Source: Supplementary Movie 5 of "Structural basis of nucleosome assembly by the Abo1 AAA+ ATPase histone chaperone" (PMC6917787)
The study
The authors examine Abo1, the fission yeast (Schizosaccharomyces pombe) relative of human ATAD2, using purified protein, single-molecule DNA assays, cryo-EM and high-speed atomic force microscopy (HS-AFM). AAA+ ATPases as a family are ring-shaped oligomeric motors that use ATP.

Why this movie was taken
To follow the shape of Abo1 in real time. No cells are filmed. It is an example HS-AFM recording of recombinant wild-type Abo1 (nearly full length, without its acidic N-terminus, made in insect cells) on APTES-treated mica, in buffer at room temperature with 2 mM ATP; no histones or DNA are mentioned. It is a single panel. There is no fluorescent marker: the image is a surface scan, and in the usual AFM colour scale brighter orange to white means higher and black is the mica. The paper gives 5 frames per second for its ATP movies; the playback speed of this file is not stated. No clock or scale bar is visible in the frames supplied.

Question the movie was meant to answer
With ATP present, does the shape or height of any part of an Abo1 molecule change over time, and if so, where and how often?

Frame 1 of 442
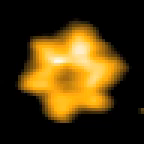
A single Abo1 molecule lies on the mica as a closed ring of six subunits around a central pore, with one blunt lobe radiating from each. Abo1 is a histone chaperone, and ATAD2-family proteins carry two AAA+ modules and a bromodomain per subunit. In AAA+ motors generally, ATP binds at the interfaces between neighbouring subunits. Binding and hydrolysis there shift the subunits against each other, and that motion is normally passed to a substrate threaded into or held by the pore. Here ATP is present but no histone is mentioned, so the movie asks whether the ring moves by itself, and whether the subunits move together, in sequence or at random.

At the start the hexamer is intact but not symmetric. Three adjacent subunits stand highest, with two sharp peaks near the pore rim, while the three opposite are lower and more even. This could reflect subunits in different nucleotide states or a staircase-like arrangement, but a ring tilted on its support would look similar; one frame cannot separate these. The pore is a shallow dip that never reaches the mica level, either because protein lies beneath or because the tip is too broad to enter. The lobes are probably the outer part of each subunit, though height alone cannot assign domains.

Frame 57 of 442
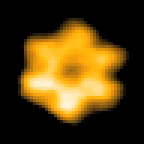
The Abo1 hexamer stays closed while its subunits change height, and the asymmetry has largely reversed: the three subunits that began lower are now highest, and the formerly raised arc has sunk. A fixed tilt is therefore ruled out. Rocking of a rigid ring could explain the reversal, but not the moment early in the interval when two opposite arcs stood high together with lower subunits between them.

One subunit also lost its outer lobe on its own for two scans, about 0.4 s at 5 scans per second, and then regained it while the other five lobes stayed out. Single subunits can therefore sink and recover. ATP binding and hydrolysis at separate interfaces could drive such shifts without histone, but thermal motion or tip force could contribute, and there is no nucleotide-free control here.

High positions otherwise showed no steady march around the ring. The pore persists while its outline varies. A neighbouring particle touched one lobe on and off for about 4 s and then left; it may have nudged the ring, though heights were already changing before contact.

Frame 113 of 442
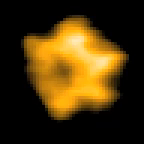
One Abo1 subunit has now changed much more than its neighbours: its outer lobe has sunk or folded in for the second time, leaving five clear lobes and a low stretch of ring. It first lost its lobe for about seven scans, about 1.4 s, recovered to become one of the highest subunits, then sagged and lost the lobe again about 2 s ago. The pore is displaced toward this sector, where its rim is lowest, though protein still bridges the gap above the mica.

The first episode shows that the drop is reversible, so loss of the subunit is unlikely. During it the directly opposite subunit also lost its lobe for about five scans, and two opposite lobes cannot sink together by rigid rocking. In cryo-EM work, ATP-bound Abo1 opens from a symmetric ring into a spiral with two subunits set apart (PMC7289582); a subunit at such a seam would lie lower, so this is a plausible reading of the missing lobe, but height alone does not report nucleotide.

Midway a third lobe vanished for about one scan, with a detached patch beyond it, suggesting rapid motion or tip disturbance. No order around the ring emerges.

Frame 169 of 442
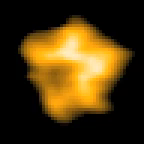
Abo1 has exchanged its low state between two neighbouring subunits and then passed it back. The weak subunit stayed low for the first 7 s, with its sector open while the subunits on the far side formed a high ridge. Its lobe then pushed out over several scans, and as it did so the lobe beside it disappeared. That neighbour stayed low for 11 scans, about 2.2 s, while the formerly weak subunit held a full lobe. Within a scan or two the pair then reversed: the neighbour's lobe returned and the original subunit sank again, where it has stayed.

This shows that the long low state was reversible, not a lost subunit or a permanent attachment to the mica. The other lobes kept their places during the exchange, so a turn of the ring or whole-ring tilt fits poorly. The two subunits may be coupled through the interface they share, with a change at one favouring the opposite change at the other, although one exchange and its reversal cannot establish that.

The opposite subunit also lost its lobe for a single scan at the start. The opposite side is again a high ridge, and the pore lies beside the weak sector as a broad, shallow dip.

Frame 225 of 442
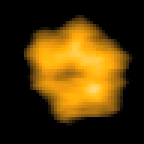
The same Abo1 subunit has kept its outer lobe low throughout this interval and before it began, more than 13 s in all, but its inner rim has not been fixed. Midway its rim rose to close a wall round the pore while the lobe stayed missing, and the highest part of the ring moved from the far side to this side. The rim later sank, leaving the pore as a groove running toward the edge, and has now partly refilled. Rim and lobe may therefore move partly independently.

The ridge's change of side could be partly rocking, but the pore also nearly filled at that moment and then reopened, so the subunits probably moved inward or changed height relative to each other. The directly opposite subunit lost its lobe for a single scan without the weak subunit recovering, so an exchange between subunits is not required for either to move.

The ring is now flatter, with one peak on a different subunit and a slit-like pore. No repeated order is visible. A long pause in one nucleotide state, or temporary adhesion of the lobe to the mica, could hold it down; the movie cannot separate these.

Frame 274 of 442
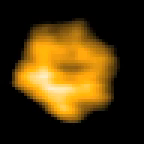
The Abo1 subunit that stayed low for so long has fully recovered: it pushed out a distinct lobe within one scan, early in this interval, and has kept it since, now among the highest parts of the ring.

Once it was up, other subunits took turns. Within about a second the directly opposite subunit lost its lobe for three scans. As that lobe returned, the one beside it sank in the next scan, a second exchange between neighbours. This subunit carried the single peak in the last note; it stayed low for about 20 scans, 4 s, and then returned, restoring six lobes. The scan between the two losses is streaked, so tip disturbance may have contributed to the timing, but the long low state that followed is not a one-scan artefact.

The pore shifted toward the low sector, then became central and round before narrowing again. The subunits on either side kept their lobes, so this was probably a local bend or opened interface, not whole-ring tilt. Irregular nucleotide turnover could move the low state in this way. The three adjacent raised subunits now could include some tilt.

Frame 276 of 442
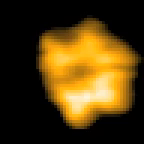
One Abo1 subunit has dropped out of the raised arc within two successive scans, about 0.4 s if each movie frame is one scan at the reported 5 frames per second. At the start it was among the highest, with a long outer lobe. One scan later the lobe was shorter and lower, with a ragged edge that suggests movement during the scan, and now it is gone, leaving five lobes. The pore became shallow midway, then reopened as a dip sloping into the weak sector.

The two flanking subunits kept their lobes and did not sink with it, and the raised ridge now lies on two other neighbouring subunits. Tilt alone therefore fits poorly; a local bend, perhaps after a nucleotide change at one interface, fits better. The whole ring also shifted sideways, so slippage or a tip push may have contributed. A drop this fast means the earlier, widely spaced samples could have missed similar switches.

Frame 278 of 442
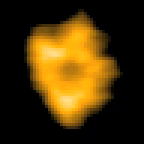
A second Abo1 subunit has collapsed just after the first. It lies two places round the ring from the subunit that lost its lobe, and carried half of the high ridge. Within one scan it sank and its lobe shrank to a low stub; it has since spread into only a low shoulder. The subunit between them dipped at the same time, then regained much of its height. The far side rose as the ridge fell, so rocking probably contributes, but the middle subunit's separate recovery points to local movement too.

A third subunit, next to the second on its far side, is now sinking as well: most of its lobe has dropped to a low shelf with an abrupt step, as if it moved while being scanned. Three of the six lobes are therefore low at once, so the ring does not always hold just one subunit down. At the first weak subunit, the rim has risen and closed the groove, leaving a rounder, more central pore, yet its outer lobe is still missing. Rim and lobe may therefore move partly independently. Nucleotide turnover at separate interfaces could produce this. The ring has shifted again, so tip force remains possible.

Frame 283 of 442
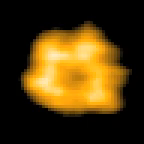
Both collapsed Abo1 subunits have recovered, while the subunit between them has sunk. The second to fall rose first, regaining a high lobe within one scan. One scan later the first pushed its lobe back out and became the highest part of the ring; its abruptly cut edge suggests it flipped up during that scan. The middle subunit then shortened and sank, and still forms only a low, blunt edge. Its stub was visible beside the returned lobe, so these are two subunits, not one lobe swinging sideways.

The third subunit to weaken, which lies opposite the first, has stayed a low, ragged shelf throughout this interval. The ring now has two low positions two places apart, with a high subunit between them, which fits poorly with whole-ring tilt. The falls and recoveries do not march round the ring; irregular nucleotide turnover could produce them, but tip force is not excluded.

The recovered subunit's peak briefly shifted inward as the pore nearly filled, then the pore reopened. The two completed low states lasted about 0.4 s and 1 s, if each movie frame is one scan.

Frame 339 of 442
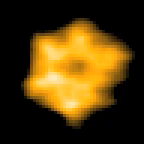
Abo1 has passed the low state among five of its six subunits in about 11 s, and only one subunit has kept its lobe throughout. The subunit that was low in the last note stayed down for about 2 s more, and as it rose its neighbour, the one with the earlier long low states, sank for about 21 scans, 4 s. During that time the opposite subunit lost its lobe for about a second and recovered.

Later two subunits directly opposite each other lost their lobes within about a scan of each other and stayed low together for 8 to 10 scans, about 2 s, while the ring's other two sides stood high. Rocking of a rigid ring cannot lower opposite sides at once, and the duration is too long for a momentary tip disturbance. Both then returned within two scans, and the subunit beside one of them sank; it is now a low stub.

Several falls coincided with a neighbour's recovery, which hints at mechanical coupling, but exchanges also occurred between subunits that do not touch, and two or three were sometimes low together. Low states last from one scan to several seconds in no order round the ring, as irregular nucleotide turnover at separate interfaces would probably produce.

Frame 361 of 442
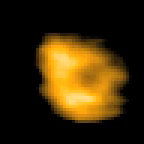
Abo1 has kept one subunit low for nearly this whole interval, about 5 s including its earlier part, while height moved around the rest of the ring; in the last few scans that low state has been handed on. The two subunits following the stub round the ring formed the highest arc early on and stayed high for several scans, so being tallest does not lead promptly to collapse.

About 0.4 s ago the stub's sector spread out into a broad lobe while the subunit on its far side, clear until then, lost its lobe in the same scan. This is another exchange between neighbours. The subunit on the stub's other side shortened at the same moment, after its lobe had been almost cut off, so more than two subunits took part.

In the present scan two further lobes have receded and the outline is smaller, although the subunit between them stays high. Most lobes had kept their places in the scans just before, which makes a turn of the ring less likely than several subunits bending at once. Nucleotide changes at separate interfaces could do this, but the ring also slid, so slippage or tip force remains a real alternative.

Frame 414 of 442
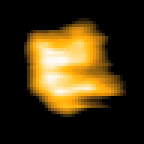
Abo1 has stayed assembled but has not returned to six lobes: two opposite subunits have been low for most of these 10.6 s. One is the subunit that lost its lobe at the end of the last interval; the other is the one with the earlier long low states.

The first of these exchanged its state with its neighbour, which lies next to the one subunit that never fell. That neighbour sank for about 20 scans, 4 s, and shortly after it went down the weak subunit put out a lobe, at first tall and then only partial. Both reversed in a single scan, when the neighbour's lobe reappeared and the weak one dropped. The subunit low in the long earlier phase flickered for about 3 s and then recovered.

In the same scan as that reversal, the other long-weak subunit pushed out its lobe for most of about six scans and sank again. The change therefore reached beyond a touching pair. The highest arc also moved from the two subunits at one end of the ring to the far side, so rocking may add to local bending. Uneven nucleotide turnover remains plausible, but several scans are streaked or stretched, including the present one, where a narrow, cut lobe was probably moving or pushed by the tip.

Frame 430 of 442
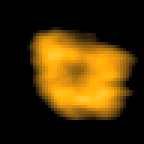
Abo1 has passed its low state on again, from the weak subunit to its neighbour, repeating the exchange this pair made earlier. For most of the interval the weak subunit's inner rim closed round the pore while its outer lobe stayed missing or a low shoulder, supporting partly independent movement of rim and lobe. Then, from one scan to the next (0.2 s if each movie frame is one scan), a broad lobe emerged there as the adjacent lobe sank to a low shelf.

That shelf, and the lobes kept elsewhere, make a neighbour swap likelier than a turn of the ring. As a recurring pattern in the same two subunits, it strengthens the case for mechanical coupling, perhaps through a shared nucleotide-binding interface, though earlier exceptions and possible tip force remain. The subunit opposite the weak one stayed low throughout and took no part, so the exchange did not reset the whole ring.

The narrow, cut lobe seen last time recovered promptly; a later streak across it is probably tip disturbance. The far-side high arc shrank mainly to one subunit, then levelled, leaving a flatter ring round a deeper-looking pore.

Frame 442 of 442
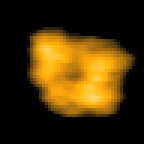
Abo1 ends the movie as an assembled ring that is still changing shape. The subunit that sank last stays a low shelf throughout, about 2.4 s if each movie frame is one scan, and its partner in the swap keeps its lobe.

Roughly opposite the shelf, two neighbours trade places for a single scan: the long-weak subunit pushes out its lobe while the one beside it drops and the pore opens into a groove on that side. Both return one scan later as the pore becomes round. Two opposite arcs now stand high with lower subunits between them, as they did early on, a pattern that rocking of a rigid ring cannot produce.

Across the movie, five of the six subunits lose and regain their lobes, for one scan to more than 13 s, with no consistent order round the ring. Irregular ATP turnover at separate interfaces, without substrate, is a reasonable explanation. Published comparison supports a role for hydrolysis: Walker B mutant Abo1, which is impaired in ATP hydrolysis, broke symmetry only once and then stayed locked (PMC10539301). This recording alone cannot exclude thermal motion or tip force.

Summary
Abo1 is a hexameric AAA+ histone chaperone. In related motors, ATP binding and hydrolysis at subunit interfaces drive subunit movements that act on a substrate. Here a ring with ATP but no mentioned substrate stayed assembled and kept changing shape. Times assume one scan per movie frame at 5 frames per second, about 88 s in total.

Six lobes surrounded the pore at the start, and for about 13 s losses were rare and brief. One subunit then lost its lobe at about 14–15 s, recovered, and lost it again from 21 to 30 s. From 30 to 32 s its neighbour was low instead; the pair then reversed, and the first subunit stayed low until about 45 s. After that the low state moved among several positions, with four subunits sinking between 55 and 57 s and opposite pairs low together near 65 s. From about 73 s two opposite subunits were low most of the time, and six lobes did not return as a lasting state. One neighbouring pair exchanged the low state in single scans at about 79 and 86 s. At 88 s two opposite arcs stood high.

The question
Yes: shape and height change with ATP present. The changes affect single outer lobes, the pore rim and the pore outline. Five of the six subunits visited the low state; the sixth kept its lobe. Opposite lobes sinking together (frames 71–74 and 325–332) argue against rigid rocking.

At least one lobe was low in nearly three quarters of scans, most often just one. There were roughly 45–50 low episodes, or one about every 2 s, though the exact number depends on where "low" is set. They lasted from one scan to 68 scans (about 14 s), with no consistent order. Use was uneven: one subunit was low in half of all scans.

This movie alone cannot show that ATP drives the changes. The companion Walker B mutant movie helps: its ring kept its lobes for 35 frames, lost one at frame 36, and had not recovered it by frame 90. Published work likewise reports repeated cycles in wild type and a single, locked break in the mutant (PMC10539301). This favours hydrolysis as the step that allows recovery and switching. One mutant molecule, a disturbed scan at its break and the lack of a nucleotide-free movie limit the comparison.

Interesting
1. Neighbours often swapped the low state (frames 149, 159, 234, 359 and 430). About ten neighbour swaps within a scan of each other compare with about two expected if the subunits' records are shifted at random. Non-neighbours also coincided more than expected, eight against three, and events cluster late. Coupling through a shared interface is possible; confidence is low to moderate. Test with many molecules and a mixed hexamer carrying one mutated ATP site.

2. A low lobe may mark the seam of the open spiral that cryo-EM found in ATP-bound Abo1 (PMC7289582). Yet a rim could rise while its lobe stayed missing (near frame 198, at 278, and before 430), so inner and outer parts may hinge. Confidence is moderate, as tip broadening blurs the boundary. Test with domain deletions or crosslinks.

3. Low times were broadly spread and one subunit dominated. A nucleotide-dependent pause or adhesion to the mica could hold a lobe down. Confidence is low from one molecule. Test dwell times across ATP concentrations, ADP, a slowly hydrolysed analogue, tip forces and surfaces, then add histone H3.

